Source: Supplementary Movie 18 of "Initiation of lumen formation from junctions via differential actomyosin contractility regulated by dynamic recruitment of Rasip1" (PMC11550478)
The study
The authors film endothelial cells of living, anaesthetised zebrafish embryos (about 30-32 h after fertilisation) as a new vessel, the dorsal longitudinal anastomotic vessel, forms. They ask how the apical membrane becomes separate from the cell-cell junctions, and what Rasip1, a regulator of Rho GTPases, and actomyosin contractility do in this.

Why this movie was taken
It is part of the description of where Rasip1 and non-muscle myosin II are over time in embryos with normal rasip1 (not mutants). Green is Myl9a-GFP, a myosin light chain reporter; magenta is Rasip1-Scarlet-I, tagged Rasip1 expressed in the vessels. Three panels, left to right: merge, Myl9a-GFP alone, Rasip1-Scarlet-I alone. Confocal imaging, 40x water objective. The printed clock runs from 0 to 1173 s; the interval is about 17 s, inferred from the frame count. No scale bar is visible. The paper text and the movie list differ on whether the region of interest is the apical compartment or the junctions.

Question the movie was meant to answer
How are Rasip1 and myosin distributed relative to each other, and does this change over time?

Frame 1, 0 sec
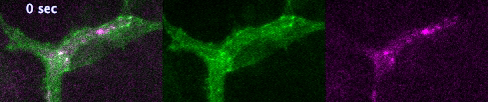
Endothelial cells are building the dorsal longitudinal anastomotic vessel here. A segmental sprout rises from the ventral side, and at its top the cells branch along the body axis to meet neighbouring sprouts. In this vessel type, contacting cells are known to form a junctional patch that opens into a ring, with new apical membrane inside it that becomes the lumen surface. For that to happen, junctional proteins must be cleared from the patch and kept at its rim, a step that is disturbed without Rasip1 (PMC8380458). Rasip1 works with Rap1 and Rho GTPase signalling, and in cultured endothelium it restrains RhoA-ROCK contractility (PMC4733052). Myl9a-GFP reports where the myosin light chain is, though not directly how much force it makes. The movie asks whether the two share sites over time.

At the start, Myl9a spreads through the cell bodies and short edge protrusions, with small foci at the branch point and toward the far end of the broader arm. Rasip1 is far more restricted: it follows a narrow track through that arm, gathers at the branch point and continues thinly down the stalk, as expected for a cell-cell interface or early apical surface. The two overlap clearly in foci at the branch point, while the strongest Rasip1 cluster in the arm sits on only a modest local rise of Myl9a. Without a junction marker, apical and junctional pools cannot be separated.

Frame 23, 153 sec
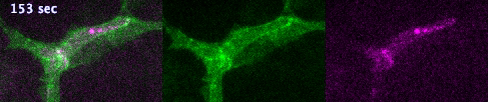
The endothelial cells keep their overall shape over these two and a half minutes, but Rasip1 is redistributed within them, and part of it shares sites with myosin. The strongest Rasip1 cluster in the broad arm holds its place for about the first minute, then shifts toward the branch point and becomes compact, leaving separate weaker foci behind it. Because it moves several times farther than the far end of the track, this is probably local remodelling along the interface rather than drift of the vessel. Clustered protein could be carried by cortical flow or be lost at one end and gained at the other; the movie cannot separate these.

A secondary Rasip1 focus, between this cluster and the arm's far end, coincides with a Myl9a focus from about 17 to 119 s, where myosin is 20-50% above its surroundings; the match is nearly gone by 153 s. Rasip1 foci near the tip also lie on bright Myl9a. At the strongest cluster, Myl9a rises only slightly, so the two proteins share some sites along the same track and not others.

At the branch point, separate Rasip1 foci give way to a more diffuse, curved patch that still overlaps Myl9a. The Rasip1 line down the stalk fades somewhat, through loss or a change of focal plane.

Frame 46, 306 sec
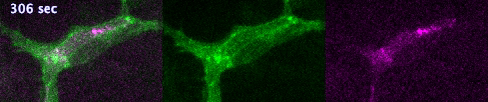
The endothelial cells are concentrating myosin at particular cortical sites while Rasip1 stays enriched elsewhere, so in the arm the two distributions become more distinct. At the branch point, Myl9a traces a curved band beside a central focus for most of the interval, then resolves into separate bright foci by 306 s. Local actomyosin contraction could gather it this way, though new assembly at those sites would look similar. Rasip1 there becomes weaker and loses its curved outline, with only partial overlap with the myosin foci. Myl9a also builds up at the arm's far tip, where Rasip1 is present but faint.

In the arm, the strongest Rasip1 focus stops moving toward the branch point, edges slightly back and draws nearer its neighbour in the row, with Myl9a raised there only slightly. The secondary focus that shared a site with myosin keeps its Rasip1 but no longer has a Myl9a peak, so the myosin there was lost or moved without Rasip1 leaving. The halt argues against steady one-way flow and fits local exchange or remodelling. The stalk's Rasip1 line returns, so its earlier fading was not lasting loss; a shift in focus or reversible recruitment could explain both.

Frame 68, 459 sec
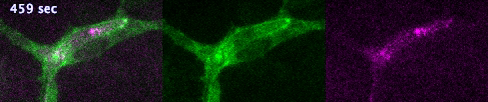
The endothelial cells assemble myosin directly at the strongest Rasip1 cluster in the broad arm and then lose it again. From about 357 to 442 s a Myl9a focus brightens at that cluster, mostly 30-45% above the surrounding cell, and by 459 s it has returned nearly to the surrounding level. The Rasip1 cluster keeps its place and brightness throughout, so myosin visits a Rasip1 site rather than being shut out of it. This short life resembles the brief Myl9a pulses described at junctions in this vessel (PMC11564304), but without a junction marker the site cannot be assigned.

Around it, Myl9a becomes more line-like: by 459 s, brighter strands run along the arm's upper edge and just below the Rasip1 track, meeting near the myosin-rich tip. This could be a junctional rim around a Rasip1-bearing apical patch, or cortical bundles at different depths.

At the branch point, the separate Myl9a foci seen at 306 s partly merge and then rearrange around a central focus. Myosin also builds up along the concave edge between stalk and arm until about 425 s, then weakens slightly, probably through reversible cortical assembly. Rasip1 becomes compact again beside the central focus and overlaps it.

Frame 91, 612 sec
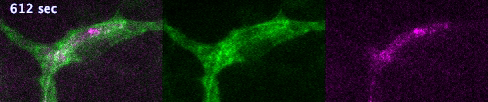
The endothelial cells now disperse the myosin they had gathered, while Rasip1 keeps its domain. At the branch point, the central Myl9a focus is strongest at about 476 s, then shrinks and breaks up by about 527 s. By 612 s a patchwork of smaller foci spreads into the base of the arm. The concentrated band along the concave edge also breaks up, and the bright tip focus fades after about 530 s. Because nearby myosin stays bright, bleaching alone is unlikely. Cycles of myosin filament assembly and disassembly, probably under fluctuating RhoA activity, would fit, as would movement out of the focal plane.

At the main Rasip1 cluster in the arm, myosin goes further than returning to the surrounding level: from 544 s Myl9a there is about a tenth below its surroundings, and at 612 s the cluster still lies in a myosin-poor gap. Rasip1 itself barely changes, so the relation at this one site has switched from shared to depleted within about two minutes. That order fits local clearing of myosin where Rasip1 persists, but does not show that Rasip1 causes it. The Rasip1 track to the branch point remains, ending in a more diffuse patch among the myosin foci.

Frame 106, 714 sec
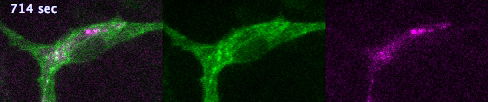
The endothelial cells clear a myosin-rich spur at the arm's base and build a smaller accumulation lower down. The Myl9a-rich spur on the arm's lower side, still distinct at 663 s, is nearly gone by 697 s, leaving a smoother edge around a myosin-poor oval. That oval could be a nucleus excluding the reporter or a thin part of the cell; nothing here shows it is lumen. From about 680 s, a Myl9a focus brightens where the concave edge enters the stalk, so myosin is probably being reassembled locally rather than simply lost, although movement along the cortex is possible.

Rasip1 keeps its domain. Its main cluster is a pair of foci close to the limit of what can be resolved, followed by a weaker focus and another near the tip; they keep their order and roughly their spacing, so they behave as lasting clusters. Myl9a at the main focus stays at or just below its surroundings, and a fine Myl9a strand runs just below the track, so separation in the arm persists. At the branch point, small myosin foci still overlap the Rasip1 patch, showing that this shared site outlasts individual myosin clusters.

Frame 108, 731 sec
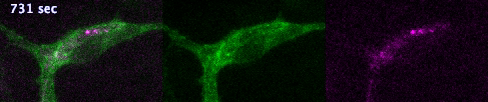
The endothelial cells keep Rasip1 in the same foci and most of their myosin pattern unchanged over this 17 s step. Both markers and the empty background dim together, a change in illumination or display that begins in the lower part of the previous frame, so the fainter look of the branch point and upper stalk is not loss of protein or of focus. Relative to the brightness of each frame, the fine structure at the branch point is as distinct as before.

In the arm, the Rasip1 pair and the weaker foci toward the tip were already present before this step; they look more separate mainly because the weak signal between them has dropped below view. The row is therefore a lasting arrangement, with no sign that the cluster broke up.

Two relative changes in myosin remain. The Myl9a focus at the stalk entrance falls compared with the branch-point foci, so that accumulation was short-lived. At the strongest Rasip1 focus, Myl9a rises from about level with its surroundings to about a fifth above them, possibly myosin returning to the site it left about three minutes earlier; because this coincides with the brightness change, one frame cannot settle it.

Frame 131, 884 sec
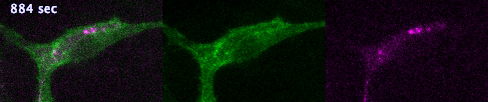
The endothelial cells reassemble myosin at the branch point into a beaded line and raise it again at the main Rasip1 cluster in the arm. At the branch point, the Myl9a band of 731 s becomes by 782 s a chain of foci running from the arm's base toward the stalk. Its brightest pair stays recognisable to 884 s, when a broader patch at the arm end of the chain rivals it. Beads on a line are expected of myosin clusters on an actin bundle, perhaps beside a junction, but no actin or junction marker confirms this. A separate focus nearby lasts throughout, so some clusters persist for minutes. Myosin at the stalk entrance returns around 782-799 s and then fades.

In the arm, Myl9a at the strongest Rasip1 focus stays about 15-50% above its surroundings through 833 s, then declines to near 10% by 867-884 s. This is a second visit, some six minutes after the one at 357-442 s, and its persistence over several frames makes a brightness artefact less likely. The four Rasip1 foci keep their order and spacing, the main pair only briefly drawing closer at 799 s, so myosin comes and goes at clusters that stay. At the branch point, the Rasip1 patch condenses into a focus close to the myosin beads. The thin stalk track also persists.

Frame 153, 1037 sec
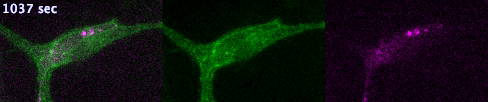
The endothelial cells let the beaded myosin line at the branch point dissolve and spread Myl9a more evenly through the broad arm, while Rasip1 stays clustered. The beads are still distinct at 901 s, weaken by 935-952 s, and leave only a few soft foci by 1037 s. From about 918 s Myl9a fills in the myosin-poor oval, with a brief focus below the Rasip1 row around 986-1003 s. Myosin filaments probably disassemble into a diffuse pool and reassemble elsewhere, though a shift to a more cortical focal plane could also contribute. This filling weakens my earlier suggestion that the oval was a fixed nucleus or thin region, unless the focus changed.

Rasip1's two main foci and the two weaker ones toward the tip all persist with nearly constant spacing, so the whole row outlasts the myosin around it. Myl9a is close to its surroundings at the strongest focus, but around 952-986 s it rises 30-40% at the third focus, another brief shared site. At the branch point, Rasip1's focus loosens into a more diffuse patch as the myosin beads fade; this parallel loss could mean shared regulation or defocus.

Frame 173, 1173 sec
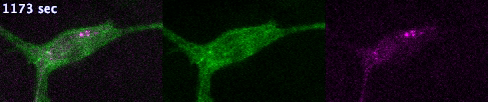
The endothelial cells keep one compact myosin cluster at the branch point while Rasip1 beside it gathers and loosens. The Myl9a focus persists from 1037 to 1173 s, but Rasip1 condenses there around 1088-1105 s, becomes more diffuse by 1122-1139 s and partly gathers again by 1173 s. Because myosin stays focal while Rasip1 spreads, the parallel loss I noted at 1037 s does not reflect a fixed link between them, and defocus alone explains this later change poorly. Myosin also gathers along the concave edge from 1054 s and broadens there by 1173 s, probably another round of cortical assembly, while the focus in the arm's base fades.

In the arm, Rasip1 keeps its pair and the weaker foci beyond it, with Myl9a close to its surroundings there. The vessel has meanwhile become slimmer: compared with the start, the stalk is about a third narrower and the cell beyond the arm's tip has drawn out into a thin process, with the far end of the Rasip1 track moving back along with the tip. Retraction would fit, though a change of focal plane could contribute. Over the whole movie, the Rasip1 clusters last while myosin comes and goes, overlapping them steadily at the branch point and transiently in the arm. Whether the Rasip1 domain is apical or junctional remains unresolved, and no lumen opening is evident.

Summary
Endothelial cells building a vessel must keep new apical membrane separate from the junctions around it, and Rasip1 is known elsewhere to restrain RhoA-driven contractility (PMC4733052). Here Rasip1 occupies a narrow track through the broad arm, a patch at the branch point and a thin line down the stalk. In the first two and a half minutes its main arm cluster shifts toward the branch point and becomes compact. In the second half the arm holds a row of about four foci, which keep their order and nearly constant spacing to 1173 s while the arm and its tip draw back. The Rasip1 clusters are therefore long-lived, apart from the looser branch-point patch.

Myosin changes faster. Myl9a foci gather at the branch point and arm tip by 306 s, disperse by 612 s, form a beaded line around 782-884 s, and then spread through the arm, leaving one persistent branch-point focus. At the main Rasip1 focus, Myl9a rises twice, at about 357-442 s and 731-833 s, with a dip below its surroundings around 544-697 s. This probably reflects repeated actomyosin assembly and disassembly, as in the brief Myl9a pulses described at junctions of this vessel (PMC11564304). No lumen opening is evident.

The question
The movie shows a changing relation on a stable Rasip1 pattern. The two proteins overlap at the branch point throughout, more closely in the first twelve minutes than later. In the arm, overlap is transient and moves between foci: a secondary Rasip1 focus at about 17-119 s, the main focus at 357-442 and 731-833 s, and the third focus at 952-986 s. Between these, Rasip1 foci lie in ordinary or slightly myosin-poor cortex, flanked by Myl9a strands. So Rasip1 and myosin clusters can coincide, without lasting exclusion or lasting colocalisation, and I see no steady progression from mixed to separated. Both signals and the background dim together between 714 and 731 s, so brightness cannot be compared across that step, and the second rise begins close to it. Without junction, apical or lumen markers, the movie cannot say which compartment holds either protein, or whether Rasip1 clears the myosin.

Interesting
First, myosin returns to the same Rasip1 focus after about six minutes. This could be a local cycle in which contractility builds and Rasip1 signalling then damps it. Confidence is moderate for two rises, low for a cycle or cause, since only two are seen in one cell. A RhoA activity sensor with longer, faster imaging, compared with rasip1 mutants, would test it.

Second, the vessel slims: its outline in this view shrinks by about 16% before the brightness change and continues to shrink after it, the stalk narrows by about a third, and the cell beyond the arm's tip becomes a thin process. The far end of the Rasip1 track moves back with the tip, so its shortening looks like retraction of the whole contact rather than loss of Rasip1 from one end. Confidence is moderate, since focus could contribute. A membrane marker in full z-stacks, with and without myosin inhibition, would test this.

Third, Rasip1 foci last for at least eight minutes while myosin beside them turns over within one or two. They may be stable scaffolds at a maturing contact or apical surface. Confidence is moderate for persistence, low for identity. FRAP, and imaging with VE-cadherin or ZO-1 and an apical marker, would distinguish these.

